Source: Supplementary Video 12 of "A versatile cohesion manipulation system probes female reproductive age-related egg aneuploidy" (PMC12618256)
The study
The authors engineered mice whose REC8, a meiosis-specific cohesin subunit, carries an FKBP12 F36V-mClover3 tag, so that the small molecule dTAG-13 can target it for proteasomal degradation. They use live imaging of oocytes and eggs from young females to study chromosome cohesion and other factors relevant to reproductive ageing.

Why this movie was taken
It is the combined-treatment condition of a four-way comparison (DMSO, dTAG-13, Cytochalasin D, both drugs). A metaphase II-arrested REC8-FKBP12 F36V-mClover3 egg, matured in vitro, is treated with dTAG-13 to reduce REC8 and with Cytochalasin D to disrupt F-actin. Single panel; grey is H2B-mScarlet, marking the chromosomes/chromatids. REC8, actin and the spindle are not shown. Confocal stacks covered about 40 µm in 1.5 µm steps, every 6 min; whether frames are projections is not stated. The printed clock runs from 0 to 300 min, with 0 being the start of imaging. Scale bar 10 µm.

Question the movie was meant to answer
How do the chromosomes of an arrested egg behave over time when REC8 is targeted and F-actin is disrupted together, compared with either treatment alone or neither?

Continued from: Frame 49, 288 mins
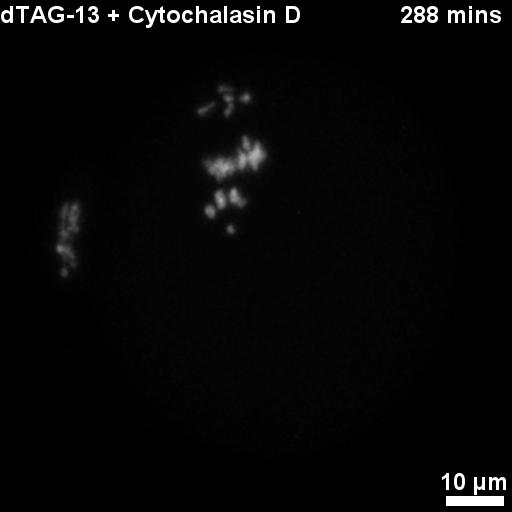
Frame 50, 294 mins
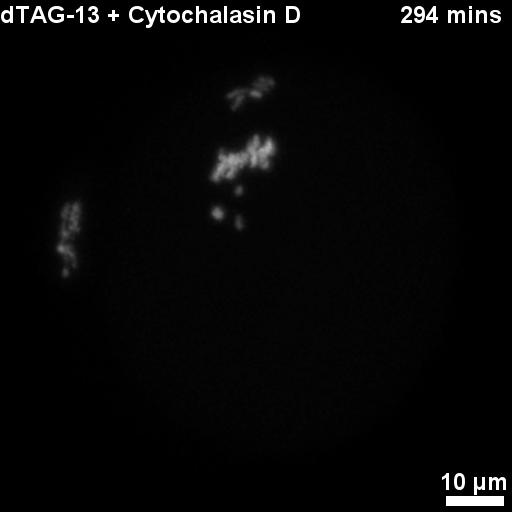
The egg's spindle has recaptured more near-pole chromatin, and the plate is one connected band again. Of the three larger near bodies, the middle one has left its place and the two-lobed one is replaced by a small piece, while the plate gains rods on its near face at one end. The share of the egg's H2B signal outside the plate falls from about 40% to about 24%. Most of that chromatin has probably moved about 4 µm (0.6–0.7 µm/min) into the plate, supporting kinetochore recapture over a shortening pole. The outer compact body moves only about 1.3 µm, close to the plate's drift of about 1 µm away from the stationary polar-body set.

The far group shifts sideways by about 4 µm, more than this drift, and lines up roughly parallel to the plate, as expected of chromatids across a broad pole. The line between the stray groups swings by about 12°, but the plate's outline changes too much as chromatin joins it to show a clear turn, so rigid spindle rotation isn't established.

Sharper imaging probably helps reveal the parallel rods. Realignment without visible sister separation fits continued arrest, but doesn't show restored cohesion.

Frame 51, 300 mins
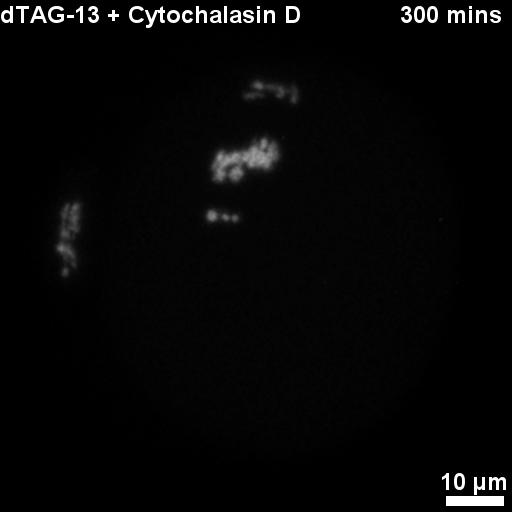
The egg's spindle ends the recording still shuttling chromatids, with no synchronous anaphase after five hours. The near group becomes a row of one larger and two smaller bodies about 10 µm from the plate. The small inner piece probably moved nearly 5 µm poleward (about 0.8 µm/min), reversing the inward trend. Alternatively, it joined the rounded lobe on the plate's near face while the elongated outer piece divided in two.

The far chromatids slide another 3.5 µm or so sideways and form a loose line. The line between stray groups swings about 10°, and the plate seems to turn slightly the same way, so partial spindle rotation is now plausible; the polar-body set stays still. The strays remain oblique to the plate, so they mark the spindle axis poorly.

Plate rods look more like rounded clumps, perhaps because they turned in depth. Overall, cohesion appears to fail piecemeal despite arrest; F-actin's contribution needs the other three conditions.

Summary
In a metaphase II-arrested egg, REC8 cohesin holds sister chromatids together against kinetochore microtubules pulling toward opposite poles, and arrest keeps separase inactive. Here dTAG-13 should remove that linkage without anaphase, while Cytochalasin D disrupts F-actin. At 0 min the chromosomes form one gathered set. By 6 min two isolated rods lie on opposite sides of it, and their spacing grows from about 15 to 20 µm by 18 min. From 36 to 126 min more pieces come loose at staggered times and move independently at roughly 0.3–0.6 µm/min, some poleward and some back. Between 156 and 180 min stray chromatin returns and the plate tidies, but it frays again by 198 min. From 216 to 300 min departures and recaptures run side by side, at up to about 0.9 µm/min. The share of the egg's H2B signal outside the plate is about 5% at 6 min, near 20% from 120 to 216 min, and peaks near 40% at 276–288 min, when the plate briefly splits. It then falls to 22–24% as chromatin is recaptured. At 300 min a plate remains between two stray groups, so cohesion probably failed piecemeal, without synchronous anaphase.

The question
With both treatments this egg's chromosomes scatter early and repeatedly, and further than in the companion eggs. The DMSO egg keeps one intact plate for 300 min. The Cytochalasin D egg loses one piece that returns by 49 min, then another from 182 min that travels about 20 µm out. The dTAG-13 egg has nothing clear of its plate until about 30 min, two strays from 138 min and four by 300 min, with at most about 27% of its H2B signal outside the plate; its first two strays stay out. This ordering fits earlier work in which F-actin disruption accelerated scattering in eggs with partly degraded Rec8 (PMC9858517). That work also found fewer chromatids realigning, whereas here many bodies return to the plate. With one egg per condition in this set, the size of the effect can't be judged, and another dTAG-13-only egg (Supplementary Video 6) also shows several pieces leaving and returning. REC8 loss, actin disruption and spindle integrity aren't shown, and many bodies can't be identified as single chromatids.

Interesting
1. The polar-body set stays compact and still for 300 min while the egg's chromosomes scatter. It may simply lack a working spindle, because the polar-body chromatin in the DMSO egg hardly moves either. Confidence is low that this says anything about cohesin. Test: image REC8-mClover3 and microtubules in both sets, and depolymerise microtubules in dTAG-13-treated eggs.

2. Loose chromatin repeatedly leaves and returns to the plate, so a tidy plate, as at 180 min, need not mean intact cohesion. The body that rejoins by 174 min carries about twice a lone chromatid's signal, so some travellers are probably pairs or neighbours moving together. The movement is clear, but the cause is uncertain. Test: label kinetochores and microtubules, count chromatids, and inhibit Aurora B/C.

3. The spindle drifts and turns while the polar-body set stays put, but F-actin loss isn't clearly the cause: the DMSO plate also drifts up to about 2.7 µm in 24 min and turns up to about 20°, and the Cytochalasin D plate drifts no more than that. Only the late drift here, about 6 µm between 270 and 294 min, exceeds all three, and changes in plate membership may inflate it. Test: track spindle poles and cortex in many eggs of all four conditions.

